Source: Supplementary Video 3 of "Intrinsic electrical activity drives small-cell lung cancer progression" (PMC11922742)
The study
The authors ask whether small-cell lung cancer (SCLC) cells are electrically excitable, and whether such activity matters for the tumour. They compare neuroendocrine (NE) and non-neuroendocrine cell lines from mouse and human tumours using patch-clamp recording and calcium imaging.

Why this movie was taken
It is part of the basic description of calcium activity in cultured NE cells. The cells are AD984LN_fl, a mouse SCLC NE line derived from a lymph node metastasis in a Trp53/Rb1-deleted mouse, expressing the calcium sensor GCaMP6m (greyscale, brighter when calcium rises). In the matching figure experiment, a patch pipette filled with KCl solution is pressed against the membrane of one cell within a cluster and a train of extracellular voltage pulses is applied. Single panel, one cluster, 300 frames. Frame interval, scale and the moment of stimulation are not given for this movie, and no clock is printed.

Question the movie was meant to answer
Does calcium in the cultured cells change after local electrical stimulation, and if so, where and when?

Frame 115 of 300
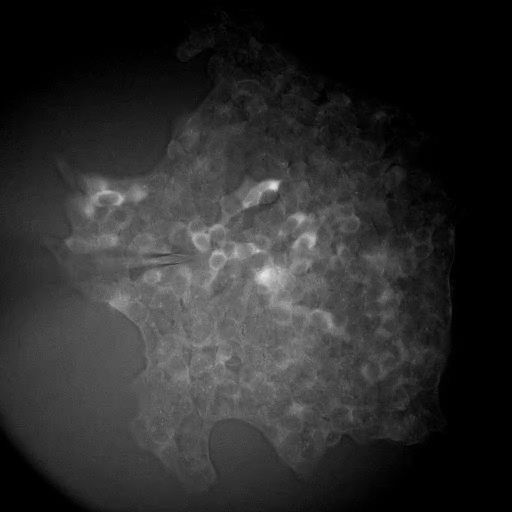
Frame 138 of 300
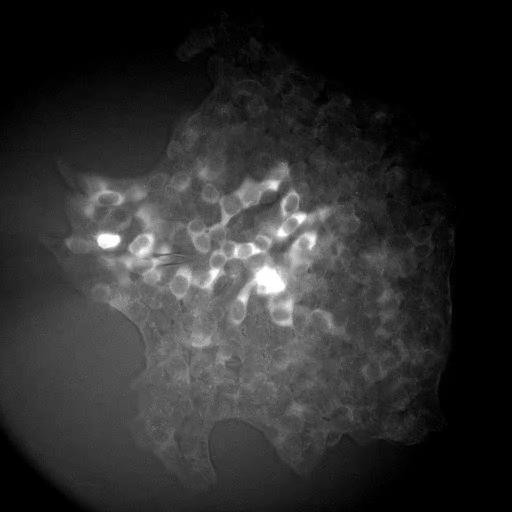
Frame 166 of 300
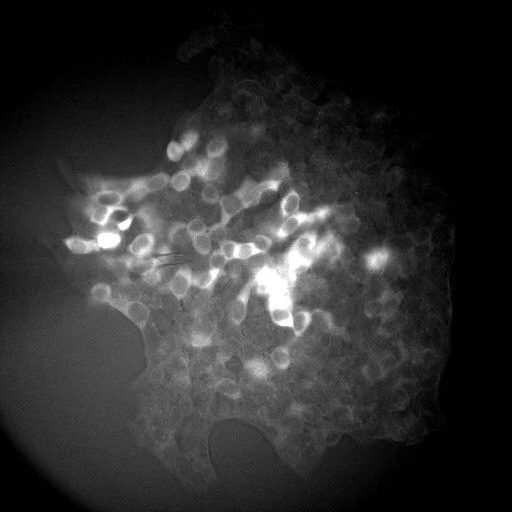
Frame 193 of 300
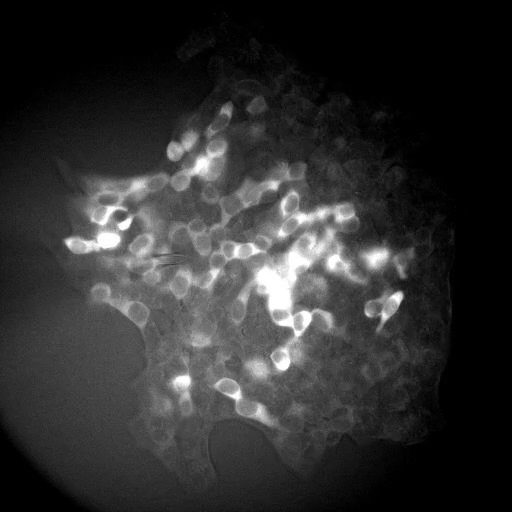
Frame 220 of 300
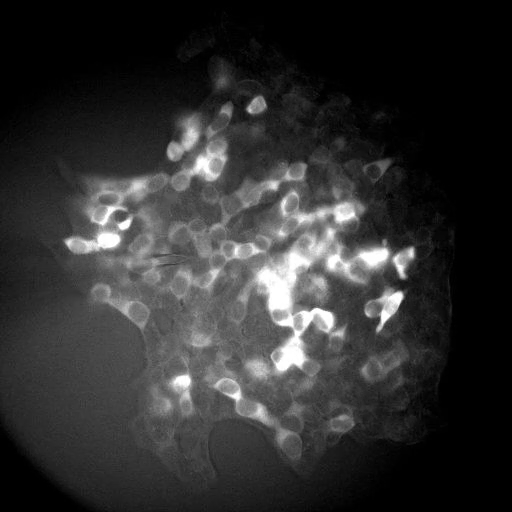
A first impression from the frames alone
An expanding band of calcium with a recovering core, resembling a slow spreading depolarisation. Seen: cells near the pipette light by about frames 120-138, recruitment then moves patchily to the margins, and the core fades while outer cells stay bright. By frames 265-300 the active cells form a broken ring around a largely quiet centre. Many outer cells, such as those beyond the tip and at the far lower margin, look as bright as or brighter than the cells flanking the pipette, so the signal does not obviously weaken with distance. Known: a passive plume from a point source should weaken outward and stay strongest at the source, whereas a regenerative signal keeps its strength and can leave a less responsive wake. Inference: the culture may act as a heterogeneous excitable medium, with potassium, ATP or another released transmitter renewed by each recruited cell. The notes describe the relay and the core recovery, but do not use undiminished amplitude plus a recovering core as evidence for regeneration. Saturation and uneven sensor expression limit the amplitude comparison.

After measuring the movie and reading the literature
Calcium spreads outward while centre cells fade
In one stimulated patch of lung cancer cells calcium rises farther and farther out without getting dimmer while the centre fades, but neither feature shows that the cells relay the signal, and the timing cannot tell relay from slow diffusion.

The deciding test is missing: nobody here switches the pulses off, blocks release or measures the messenger. The test that could be run, the speed law, did not decide. All counts are from one movie of one cluster with a clock inferred from Fig. 1f.

What is seen is solid. After the inferred pulse start near frame 88, cells within about 50 um of the tip light almost together around frames 120-130, then cells farther out follow until the end (127 ROIs). Peak brightness does not fall with distance, in all 127 ROIs or in the 83 never saturated, or without the cells still rising (103). At the end 19 of 29 core ROIs have lost more than half their peak, against 6 of 41 next out and 0 of 57 beyond. How dark the core becomes depends on the haze correction; the gradient does not.

The reading goes less well. The ring is largely a matter of timing and history. Core cells started earlier, and many had already been active before the pulses; without those, the core does not fade significantly sooner than the next band (12 vs 27 ROIs, p 0.17). Of 22 cells active early, 21 fired again, which argues against a long refractory wake. Fading needs no wave: it also follows carbachol (52 ROIs; Extended Data Fig. 3d), though that is another stimulus. Flat amplitude is not proof either: sensor cells near astrocyte waves respond without decline, which those authors read as passive ATP spread. Calcium in these cancer cells grows with spike number, so flatness does imply strong drive far out, but from what is unknown.

On speed, beyond 45 um a constant 3.4 um/s clearly beats diffusion started with the pulses, and movie cells show r^2/t rising from 292 to 453. Yet diffusion starting 7-8 s later fits as well (difference -0.18 to 0.67 s), and my reading of the published rings fits diffusion. A core that discharges and leaks a hindered messenger, and a true relay, are about equally likely.

The source paper already plots the delayed onset, the tall outer traces and the inner decline, and argues for a diffusible factor; the authors name ATP, acetylcholine and potassium in review. What remains is a larger count of a published event, with an undecided mechanism. Stopping the pulses once the core has fired would separate the two.

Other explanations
1. Self-renewing relay (K+, ATP or ACh re-released by recruited cells; spreading-depolarisation-like). For: beyond 45 um a constant 3.4 um/s beats diffusion anchored at the inferred pulse start (96 merged ROIs: MAE 4.33 vs 5.71 s, difference 0.42-2.13); curvature CI spans zero; r^2/t from movie cells rises 292, 360, 453 um^2/s at 48, 80, 109 um (n=18, 21, 20), opposite to a stalling plume. Against: diffusion starting 7-8 s later fits equally (4.43 s; difference -0.18 to 0.67); 21 of 22 early-active cells fire again at >=50% of their first response, so no lasting refractory wake; no blocker data. About 0.45.
2. Passive spread from pipette or discharged core. For: delayed-start fit above; three published rings read as r^2/t about 411, 444, 445, constant as diffusion predicts; pulses continue, so the source may persist. Against: point source with free K+ diffusivity fits worse (5.37 vs 4.22 s), improving only at hindered D of 50-100 um^2/s; simultaneous core (n=33). About 0.45.
3. Direct electrical field. Against: core lags the inferred pulse start by about 6-8 s, outer cells by tens of seconds. Under 0.05.
4. Coincident spontaneous wave. For: core active before pulses. Against: order about the tip; legend says n=7 cultures. About 0.05.
5. Display artefact. Haze choice changes core depth but not the gradient or amplitude result. Rejected as the cause.

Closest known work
Nearest: PMC11922742 (opened), the same experiment with nine plotted cells and a diffusible messenger proposed. Left as new: only a 127-ROI onset, amplitude and fading measurement, whose mechanism test is undecided.
PMC5640625 (opened): astrocytes; distal sensor-cell responses did not correlate with distance and the authors infer passive diffusion of continuously released ATP. Directly weakens amplitude as proof of regeneration. Differs: mechanical stimulus, glia, and the centre persists while the distal zone recovers.
PMC2857883 (opened): A549 lung cancer cells, ATP-dependent wave with bystander ATP release. Differs: scrape stimulus, not neuroendocrine.
PMC7781602 (opened): theory of relay versus simple diffusion; supplies the test.
PMC12571889 (opened by keyword): neuron-driven calcium in SCLC; no culture wave in the passages returned.
Search results only, not opened: PMC10903093, PMC12540463, PMC9586480.

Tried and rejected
Core-specific recovery: my first report said the core fades sooner even when aligned; this is not significant without pre-active cells (n=12 vs 27, p 0.17), so withdrawn as a claim. Near all-or-none response: withdrawn, since Extended Data Fig. 2l is graded. Also against a relay: sqrt beat linear on all ROIs (free start, MAE 4.25 vs 4.46; curvature above zero), driven by the flat core; beyond 45 um it vanishes. Leading-edge fits: exponents 0.74-1.05 on only 8 bins. Synthetic check at 5.1 s scatter: linear picked 81% when true, 13% when delayed diffusion is true, so weak power. Tip moved by up to 13 px: linear stays marginally ahead. Sector speeds 3.1-4.4 um/s in four sectors; two 10-ROI sectors gave 8-12 (unreliable). Quadratic term mixed in sign across sectors (2 positive, 4 negative). ROIs share out-of-focus light, so neighbour correlation under 10 um (0.45, n=20 pairs) is not trusted.

